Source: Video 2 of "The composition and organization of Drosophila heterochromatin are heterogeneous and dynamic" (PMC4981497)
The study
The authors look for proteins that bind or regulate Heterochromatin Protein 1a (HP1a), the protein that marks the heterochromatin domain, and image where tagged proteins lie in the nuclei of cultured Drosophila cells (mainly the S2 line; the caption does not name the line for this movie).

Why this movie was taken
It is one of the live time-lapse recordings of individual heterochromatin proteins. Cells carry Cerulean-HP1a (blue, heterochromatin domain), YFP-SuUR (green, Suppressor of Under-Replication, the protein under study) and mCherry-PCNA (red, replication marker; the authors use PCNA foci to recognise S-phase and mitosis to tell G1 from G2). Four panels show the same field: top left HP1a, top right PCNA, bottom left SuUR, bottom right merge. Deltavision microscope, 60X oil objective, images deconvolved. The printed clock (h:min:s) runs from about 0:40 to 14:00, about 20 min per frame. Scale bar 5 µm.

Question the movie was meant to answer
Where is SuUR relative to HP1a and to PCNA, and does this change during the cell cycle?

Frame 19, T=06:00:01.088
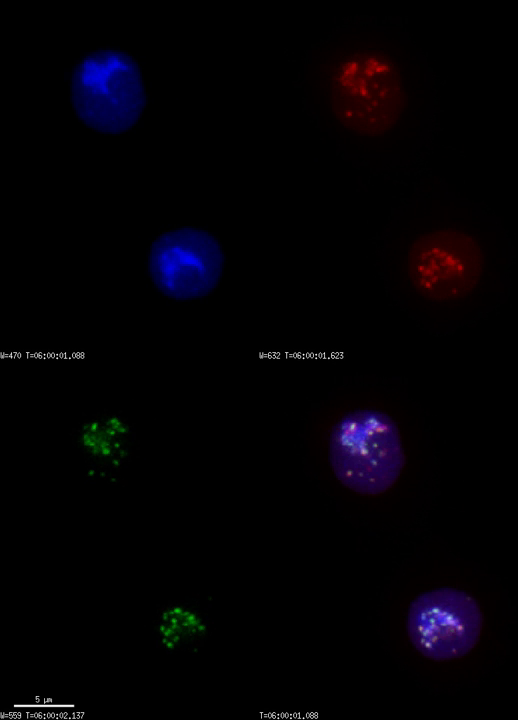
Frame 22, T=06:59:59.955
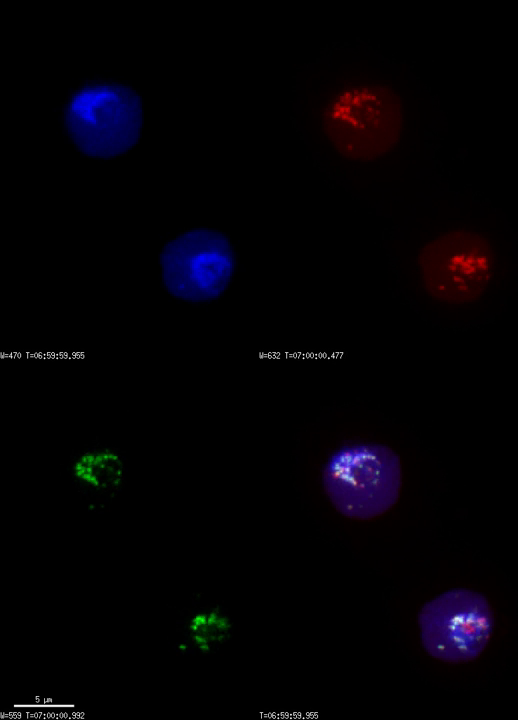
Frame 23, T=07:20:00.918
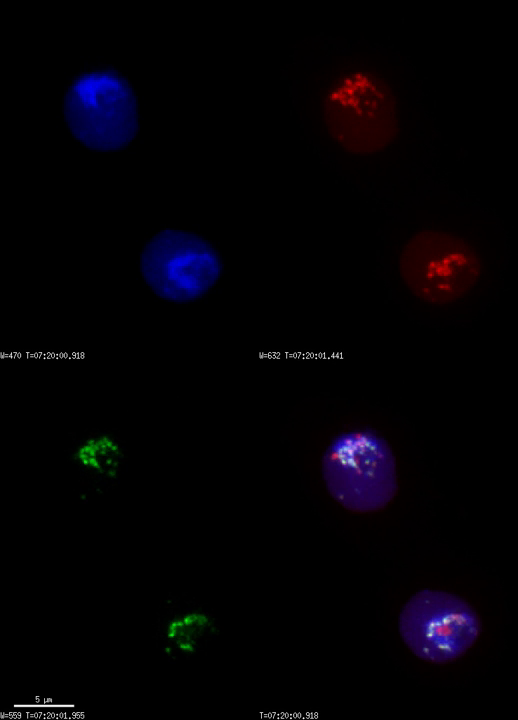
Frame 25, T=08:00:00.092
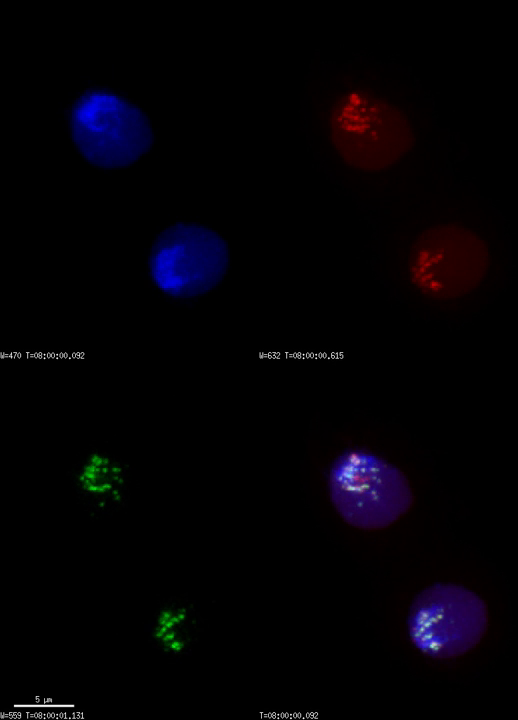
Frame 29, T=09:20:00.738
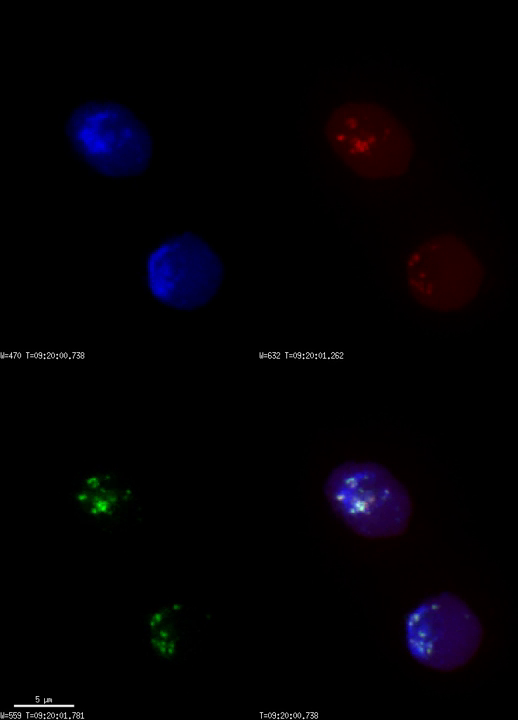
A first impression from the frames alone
Both sisters pass through a PCNA cluster inside heterochromatin that carries almost no SuUR. Seen: in each daughter a compact PCNA cluster, about 1 µm across in the lower cell, sits amid SuUR-bearing PCNA foci, at a local dip in HP1a. It lasts about 40-60 minutes and disappears. The upper daughter repeats it about 40 minutes after the lower. Known: SuUR associates with forks and heterochromatin in other work. Inference: a specific block, such as rDNA or one satellite, may replicate in a narrow late window while excluding or failing to recruit SuUR, so SuUR would read chromatin context as well as forks. Recurrence in sisters argues against random variation, but the sisters share one mother.

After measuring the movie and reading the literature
Copying heterochromatin DNA in a SuUR-poor pocket
In both daughters of one dividing fly cell, a patch of DNA in an HP1a-poor hole within the heterochromatin shows strong PCNA for about 40-80 minutes but only about a quarter to a third of the SuUR per PCNA seen at the other copying sites.

What cannot be tested comes first: there is no DNA probe, EdU, nucleolar marker, 3D stack or second movie with SuUR and PCNA. Block identity, mechanism and generality are open.

What is seen: in 2 of 2 sisters of one mother, a PCNA mass of about 0.3-0.8 µm² sits in a hole of the HP1a domain, among foci carrying both PCNA and SuUR. In 7 of 7 cell-frames SuUR per PCNA there is 0.22-0.38 of that at other sites of the same nucleus, and no comparison disc is lower. PCNA is higher than elsewhere in 5 of 7 and lower in 2. Choosing the deepest HP1a hole without looking at PCNA gives PCNA-rich, SuUR-poor holes in 7 of 7 of these cell-frames and 0 of 37 others, or 1 of 37 at the largest radius.

What speaks against a simple reading: SuUR is reduced, not absent. Upper frame 24 does not survive the most favourable 3-pixel shift. Smaller SuUR-poor PCNA patches occur at lower frames 17-18 and upper 23. The cluster lag between sisters (2-3 frames) only roughly matches the whole-nucleus PCNA lag (best fit 1-2 frames). A PCNA-free hole before the episode is found in 5 of 9 upper frames but 1 of 7 lower ones, and modest SuUR appears in the lower hole at frames 28-30, so late SuUR arrival is not excluded.

The best reading is one block copied on chromatin that binds little SuUR. A nucleolar site is plausible: the paper's nucleolar proteins lie beside or in the HP1a concavity, and holes mostly lack PCNA afterwards (17 of 21). rDNA and satellites are candidates. In polytene cells satellites respond little to SuUR loss, but rDNA rises from 4 to about 20%, so genetics does not settle it.

The paper prints the spot in Figure 7-figure supplement 1 without comment, and Figure 7 states that SuUR foci overlap completely with PCNA. That may hold in that direction: the exception is PCNA with little SuUR. The nearest opened paper, PMC9917439, calls SUUR-PCNA overlap partial in polytene nuclei; what is left as new is a timed, localised exception in a cycling cell's two daughters. Kolesnikova 2013 and Nordman 2014 were not readable. Deciding test: the same imaging with fibrillarin, then EdU with rDNA and 1.688 FISH, in many S-phase cells.

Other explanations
1. Misregistration or motion between exposures (about 0.5 s): under 1 px registration; 6 of 7 cell-frames keep a deficit even at the most favourable ±3 px shift, 1 of 7 does not. About 3%.
2. Focus, projection or display: neighbouring foci stay bright in green; no area is saturated. The movie is not stated to be a projection and 3D was not testable. About 5%.
3. SuUR arrives after PCNA: supported by other red patches at lower f17-18 and upper f23, and by SuUR of 0.28-0.37 with falling PCNA in the lower hole at f28-30, which could be late filling. Against: the cluster stays SuUR-poor for 3-4 frames; in the upper hole SuUR never reaches 0.28 at f28-36 (0 of 9 at radius 10, 1 of 9 at radius 7 or 13). Not excluded, about 15%.
4. Repair or a non-replicative PCNA store: it falls inside the PCNA peak in both sisters, but no DNA-synthesis marker. About 5%.
5. SuUR limiting in a burst of forks: neighbouring sites of comparable PCNA keep SuUR. Weak.
6. A satellite that decondenses and loses HP1a and SuUR as it is copied, making its own hole: the lower cell, with no clear earlier hole, fits this as well as a nucleolus. Not excluded (inside the best explanation).

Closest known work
NEAREST: PMC9917439 (opened, passages): SUUR and PCNA colocalize only partially in polytene endo-S; SUUR is deposited at loci rather than carried by every fork. Same principle. What is left as new: a single, timed, SuUR-poor PCNA block in an HP1a hole, in both sisters of a cycling cell.
PMC4981497 (source, opened): prints the spot, says they colocalize.
PMC6185109 (opened, passages): SUUR binds heterochromatin constitutively and forks dynamically, separable by SNF2 deletion; follicle cells.
PMC7349278 (opened, passages): SuUR Su(var)3-9 mutants hardly change satellite replication; rDNA polytenization 4% to about 20% in SuUR. No SuUR imaging there in the passages read.
PMC9736023 (opened, passages): an under-replicated rDNA structure appears in Rif1 but not SuUR mutants.
PMC9245680 (opened, passages): satellites replicate as PCNA foci at set times after Rif1 release in embryos; no SuUR.
PMC2104529, PMC5709859, PMC6409945 (opened, passages): nothing on this point found.
Kolesnikova 2013 and Nordman 2014: not found in open form, NOT read; they may already show PCNA without SUUR.

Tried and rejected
Largest SuUR-poor blob is meaningless once PCNA foci are gone (lower f37-40); rows dropped. Per-focus z-scores flagged dim early foci outside HP1a in lower f16-17 that lack SuUR; not counted as the cluster but listed as SuUR-poor PCNA. The bright-focus cut was too strict because the cluster is an unresolved mass; disc and area measures used instead. Earlier draft claims dropped after the added test: that PCNA-free holes clearly exist before the episode in both cells, that no SuUR is seen in the hole later, and that the cluster lag equals the S-phase lag. Tracking one hole through time was not possible. Lower-cell signal loss after f36 is probably focus or drift; not used.

